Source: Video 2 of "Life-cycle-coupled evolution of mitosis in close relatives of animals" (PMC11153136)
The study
The authors compare how nuclei divide in Ichthyosporea, single-celled relatives of animals and fungi, using comparative genomics, expansion microscopy and electron microscopy. They ask how the nuclear envelope is handled during mitosis in species with different life cycles.

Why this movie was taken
It is the live view of mitosis in Sphaeroforma arctica, which grows as a multinucleated cell (coenocyte) through synchronized rounds of nuclear division without cytokinesis. No drug treatment or genetic modification is mentioned. Cells are labelled with the membrane dye FM4-64, the only marker; DNA and spindle are not labelled. In live interphase cells the dye is kept out of the nucleus, so nuclei are seen as unstained areas. The display is greyscale, single panel, and appears contrast-inverted (dark = more dye), though the paper does not say so. Light-sheet imaging at 17 °C, one frame per minute; 31 frames, no printed clock. Scale bar 5 µm (black, bottom right).

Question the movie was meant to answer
What happens to the shape of the nucleus and to its boundary with the cytoplasm during mitosis?

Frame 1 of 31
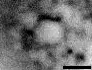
The Sphaeroforma arctica coenocyte keeps many nuclei in one shared cytoplasm and divides them in synchronized rounds without cytokinesis. Each nucleus therefore has to separate its chromosomes and become two while surrounded by common cytoplasm. Eukaryotes do this in different ways: in open mitosis the envelope breaks down and nuclear and cytoplasmic contents mix, whereas in closed mitosis the envelope persists and must stretch, gain membrane and finally be pinched or resealed into two. Intermediate forms also exist. FM4-64 inserts into membranes and, in other cells, reaches internal compartments by endocytosis, so here it reports membrane-rich cytoplasm and outlines the nucleus by exclusion. Loss of that exclusion would suggest a breached boundary, while an elongating but still dye-poor nucleus would favour an envelope that stays largely intact.

At this moment the nucleus is a single, nearly round compartment about 4–5 µm across, and it still excludes the dye, as expected for interphase or a stage before visible shape change. Dye-rich material lies against parts of its margin, heaviest on two sides; this is probably clustered endomembrane or vesicles rather than the envelope itself, which is not resolved. Without DNA or spindle labels, chromosome condensation or spindle assembly could already have begun unseen.

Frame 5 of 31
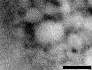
Over these four minutes the nucleus stays a single, rounded compartment that still excludes FM4-64, so neither division nor loss of its boundary is visible yet. It is about 5 µm long and 4 µm across, and any slight lengthening is within the blur of its edge, so it cannot yet be called the start of elongation. The nuclear interior stays paler than the membrane-rich cytoplasm in every frame, which argues against a large, lasting breach but could not reveal small openings or leakage of proteins.

The cytoplasm is more changeable. The membrane-rich patches beside the nucleus thin, shift and partly return, and the small dye-rich bodies farther away disappear and reappear within a minute or two. These are probably vesicles or other endomembranes moving through the shared cytoplasm and in and out of the imaged plane, rather than remodelling of the envelope. The nucleus could be in late interphase or already in early mitosis, with its spindle unseen.

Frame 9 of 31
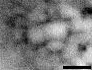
The nucleus has begun to elongate, the first clear sign in this movie that it is in mitosis. It lengthens from about 5 to 7 µm, mostly between frames 6 and 8, and narrows from about 3.5 to 2.5 µm. Its interior still excludes FM4-64, and membrane-rich cytoplasm continues to border both sides and ends. A stretching, dye-poor compartment favours an envelope that stays largely intact, although small openings would be missed.

The force probably comes from an unseen spindle lengthening inside the nucleus, as in anaphase of many closed mitoses. Mitosis in S. arctica is driven by a microtubule-organizing centre attached to the nucleus (PMC13710129), which fits this. Narrowing while lengthening suggests that similar contents are being redistributed, with the envelope reshaped and perhaps extended by membrane from the endoplasmic reticulum.

By frame 9 a faint, less clear band separates two unequal lobes. This may be the start of a waist, but one frame cannot establish it, and the duller lobe may simply be tilting out of focus. A dye-rich boundary separates the small pale body alongside from the nucleus. It could be a lipid droplet or a small vacuole, since any compartment poor in membrane would look pale.

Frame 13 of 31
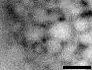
The nucleus is now constricting into two while still lengthening, from nearly 7 to about 7.5 µm, so the faint band at frame 9 was probably the start of a real waist. The middle narrows first, to about 2 µm against 2.5 µm across each lobe by frames 10 and 11, while the lobes stay broadly connected. The connection weakens sharply between frames 12 and 13, and by frame 13 a greyer zone about 1 µm wide lies between them, with membrane-rich spots on both flanks of the cleft. The lobe centres have moved from just under 4 to nearly 5 µm apart, and each lobe has rounded up, as expected if anaphase spindle elongation is pushing the daughter nuclei apart.

Both lobes remain dye-poor throughout, with no visible flooding by membrane-rich cytoplasm, which favours closed mitosis. The envelope is probably being pinched or remodelled at the waist, with endomembrane filling the cleft. Complete separation is not proven, because a thin nuclear bridge or a small opening there would be unresolved. The pale neighbouring body looks larger and its boundary with the better-defined lobe is no longer resolved, so its identity remains uncertain.

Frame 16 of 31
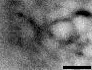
The two lobes are now separating into what look like daughter nuclei, with membrane-rich cytoplasm filling the space between them. Already at frame 14 the cleft is as dye-rich as the cytoplasm around the nucleus. The centres move from nearly 5 to just over 6 µm apart in three minutes, about 0.5 µm per minute, and the gap widens from about 1 to 3 µm, becoming a broad dye-rich band by frame 16. This strengthens the case that the waist has been cut through, although a thin bridge could still lie outside the imaged plane. The separation probably reflects continued spindle elongation, with endomembrane moving into the cleared space.

The better-defined daughter remains dye-poor and rounded, about 3 µm across, so its boundary seems intact. Its sister stays distinct through frame 15 and darkens at frame 16, but the cytoplasm around it and the whole field darken in the same minute, and it keeps about three quarters of its contrast with its immediate surroundings. A change in the optical section or in overall brightness therefore explains the fading better than dye-rich cytoplasm flooding that nucleus; later frames must test this.

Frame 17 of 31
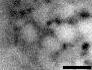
The daughter that had darkened at frame 16 again clearly excludes FM4-64, as a dye-poor oval about 2 by 3 µm with membrane-rich cytoplasm around most of it. Its contrast with its surroundings returns to the level of frame 15 within one minute, and the whole field brightens with it. That argues against envelope loss, since a nucleus flooded with cytoplasm would have to rebuild its boundary and clear its interior very quickly. Its sister has stayed dye-poor throughout, so both daughters now look like closed compartments, although small or brief openings remain possible.

The daughters barely separated further. Their centres go from just over 6 to about 6.5 µm apart, and both shifted the same way by under 1 µm along with the material around them, so most of this movement is probably of the sample or cytoplasm rather than from spindle force. One interval cannot show whether spindle elongation is slowing. Dye-rich material still lies between them, with no visible nuclear bridge. The patches around the better-defined daughter have regrouped into separate clumps, probably mobile endomembrane.

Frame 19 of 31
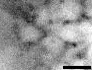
Both daughters persist as separate, dye-poor compartments, consistent with nuclei that kept or resealed their envelopes. The daughter that had briefly darkened goes from an oval of about 2 by 3 µm, still tilted at frame 18, to a rounder profile close to 3 µm across at frame 19, with dye-rich material along much of its margin. It stays clearly paler than its surroundings in all three frames, so nothing suggests lasting damage to its boundary. The rounding probably reflects its envelope relaxing, perhaps with early nuclear growth, but a different optical section could look the same.

Separation continues. The centres go from about 6.5 to just over 7 µm apart, roughly 0.35 µm per minute against 0.5 while the cleft was widening. The better-defined sister does most of the moving, and it travels farther than the membrane clumps around it, so it is not simply being carried with them. An unseen spindle may still be pushing, though microtubules outside the nuclei could also act. The membrane-rich band between the daughters thins to a crescent beside the rounder one, probably as endomembrane redistributes. The sister's edge blurs on the facing side, but its interior does not darken, so there is no sign of flooding.

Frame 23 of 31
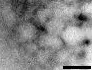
Both daughter nuclei persist as separate, dye-poor compartments, while their centres move from just over 7 to about 8.3 µm apart. At nearly 0.3 µm per minute this is a little over half the rate seen while the cleft was widening, so separation is slowing but has not stopped. Membrane clumps around the sister show no matching net outward movement, which makes bulk flow a weaker explanation than late spindle elongation or microtubule-based spacing of nuclei in the shared cytoplasm. None of these forces is labelled here.

The sister whose facing edge had blurred becomes a clearer, roughly round profile about 3 µm across. Dye-rich material borders its facing side at frame 22, and a thin membrane line separates it from the pale neighbouring body at frame 23. That line could belong to either compartment or to endoplasmic reticulum. The other daughter darkens at frames 22 and 23, but the field darkens too and the nucleus loses only about a tenth of its contrast with its surroundings, so neither nucleus shows flooding. The sister's outer side remains poorly defined, leaving small openings and true nuclear growth untested. The membrane-rich clumps keep regrouping every minute, probably as mobile endomembrane.

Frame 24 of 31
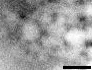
Both nuclei still look like closed compartments, within the limits of this label. The daughter that had darkened is again a clear, rounded, dye-poor profile about 3 µm across with membrane-rich cytoplasm along much of its margin, and its sister stays strongly dye-poor. The whole field brightens in the same minute, while the daughter's contrast with its surroundings rises only slightly, so the change reflects overall brightness or the optical section rather than leakage and resealing.

Their centres stay about 8.3 µm apart, with both nuclei shifting the same way by about 0.5 µm, and the rest of the field shifts with them. That points to sample movement rather than spindle force, although one minute cannot show that separation has ended.

The dense membrane clump beside the recovering daughter disperses into a weaker patch, probably as endomembrane moves or leaves the imaged plane. The thin line beside the sister blurs into a diffuse patch while the pale neighbouring body fades, so the line cannot be taken as a tracked stretch of nuclear envelope.

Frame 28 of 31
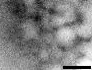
The two daughters now move closer together, so they no longer behave like nuclei being pushed apart by a spindle. Their centres go from about 8.3 to 6.5 µm apart in four minutes, in uneven steps, and the cytoplasm between their facing edges narrows from nearly 5 to about 3.5 µm. Nearly all of this is the sister travelling toward its partner. Material around the sister shifts the same way by roughly half as much, so flow or sample movement may contribute, but not all of it. The spindle has probably disassembled, leaving the nuclei to be repositioned by microtubules or carried by cytoplasm, though the sister sliding through the optical section could add to the shift. A slow separation that ends and then reverses would fit a spindle that pushed late and was then taken apart, but nothing here labels it.

Dye-rich material gathers along one side of the sister from frame 25. By frame 28 membrane-rich cytoplasm also separates much of its poorly defined outer side from a pale area beyond, giving a rounder, dye-poor nucleus about 3 µm across. The other daughter stays near 3 µm through frame 27, then darkens at frame 28 together with the whole field. It remains clearly paler than its surroundings, so neither nucleus shows flooding.

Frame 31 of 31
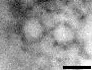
The two daughters end the movie as separate, rounded nuclei that both exclude FM4-64, probably back in interphase or close to it. The daughter that darkened at frame 28 clears by frame 29 as the whole field brightens, and stays dye-poor, about 3 µm across. Its sister's outer edge is open to a pale area at frame 29, but by frame 31 membrane-rich material borders most of its profile, just under 3 µm across.

Their centres move from about 6.5 to 5.5 µm apart, mostly after frame 29. The sister moves more than the material around it, so microtubule-based positioning is a better guess than bulk flow. In S. arctica coenocytes preparing to form cells, microtubules keep nuclei evenly placed, about 6 µm from their nearest neighbours (PMC13710129).

Across the movie, one dye-poor nucleus elongated, constricted and became two without visible flooding by membrane-rich cytoplasm, which supports closed mitosis. The daughters' combined volume, assuming round shapes, is somewhere between two thirds of the parent's and equal to it, depending on where the blurred edges are placed, so it fits partitioning of the nuclear contents without proving it. Small openings and protein leakage remain untested here; a nuclear-protein reporter could test leakage and electron microscopy the envelope.

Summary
The *Sphaeroforma arctica* coenocyte divides nuclei within shared cytoplasm, without cytokinesis. FM4-64 marks the membrane-rich cytoplasm and leaves the nucleus unstained. For about 5 minutes the nucleus stays rounded, roughly 5 by 3.5–4 µm. It then elongates to nearly 7 µm and narrows to 2.5 µm by 8 minutes, and reaches about 7.5 µm by 11–12 minutes, probably stretched by an unseen anaphase spindle. A waist forms from 9–10 minutes and weakens sharply by 12 minutes, flanked by membrane-rich spots. By 13 minutes the cleft is as dye-rich as the cytoplasm, with the lobe centres about 5 µm apart; they are just over 6 µm apart by 15 minutes. Both look like separate daughter nuclei, although a thin bridge outside the imaged plane is not excluded.

The daughters round up and keep separating, more slowly, to about 8.3 µm by 22–23 minutes. They then approach to about 5.5 µm by 30 minutes, probably after the spindle has gone. Both end dye-poor, about 3 µm across. One daughter darkens at 15, 21–22 and 27 minutes, each time together with the whole field and while still paler than its surroundings, so this is not evidence of envelope loss.

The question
The nucleus elongates (frames 6–9), constricts (9–13), separates into two (13–16) and rounds up (19–31). Its boundary with the cytoplasm appears to be maintained throughout, with no lasting flooding by membrane-rich cytoplasm, which supports closed mitosis.

The movie answers the shape question clearly but the boundary question only partly. FM4-64 exclusion reports where membranes are absent, not whether the envelope is sealed, so small openings or protein leakage could be missed, especially at the cleft. Other pale compartments exclude the dye too, so nuclear identity rests on continuity between frames. Companion data fill part of the gap: Supplementary Video 6 shows an S. arctica anaphase nucleus with a microtubule bundle running pole to pole inside an envelope that can be followed along both long sides, and Supplementary Video 4 shows nuclear pores around the whole elongated nucleus. Later work also describes mitosis in this species as closed and driven by a nucleus-associated microtubule-organizing centre (PMC13710129). Neither companion view shows the cut at the waist.

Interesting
Separated daughters come back together (frames 24–31), and over the movie the sister moves out and back by more than 2 µm while material around it shows little net shift. A spindle that pushes until about frame 23 and then disassembles, followed by microtubule-based positioning, would explain this better than bulk flow. In coenocytes about to cellularize, microtubules keep nuclei evenly spaced, about 6 µm apart (PMC13710129), close to the final distance here. I am moderately sure of the approach, because the facing edges also close, but sliding through the optical section, or confusing the sister with the pale area beside it, could mimic part of it. Volumetric imaging with labelled histone and tubulin, plus microtubule depolymerization just after separation, would test this.

Membrane-rich spots flank the waist (frame 13). Endomembrane could help seal the envelope, or simply fill vacated space. Confidence is low, because similar clumps move around the nucleus at other times. ER and ESCRT-III markers, with electron microscopy of waist-stage nuclei, could distinguish these.

Daughter volumes, assuming round shapes, sum to roughly 70–100% of the parent's, with total surface from similar to about a third greater, depending on how the blurred edge is placed. Splitting one sphere into two equal ones at constant volume needs about 26% more surface, and in fission yeast such envelope expansion is required for closed mitosis (PMC4728079). This movie cannot tell whether S. arctica adds envelope, so confidence is low; three-dimensional imaging of a nuclear-envelope marker could measure it.

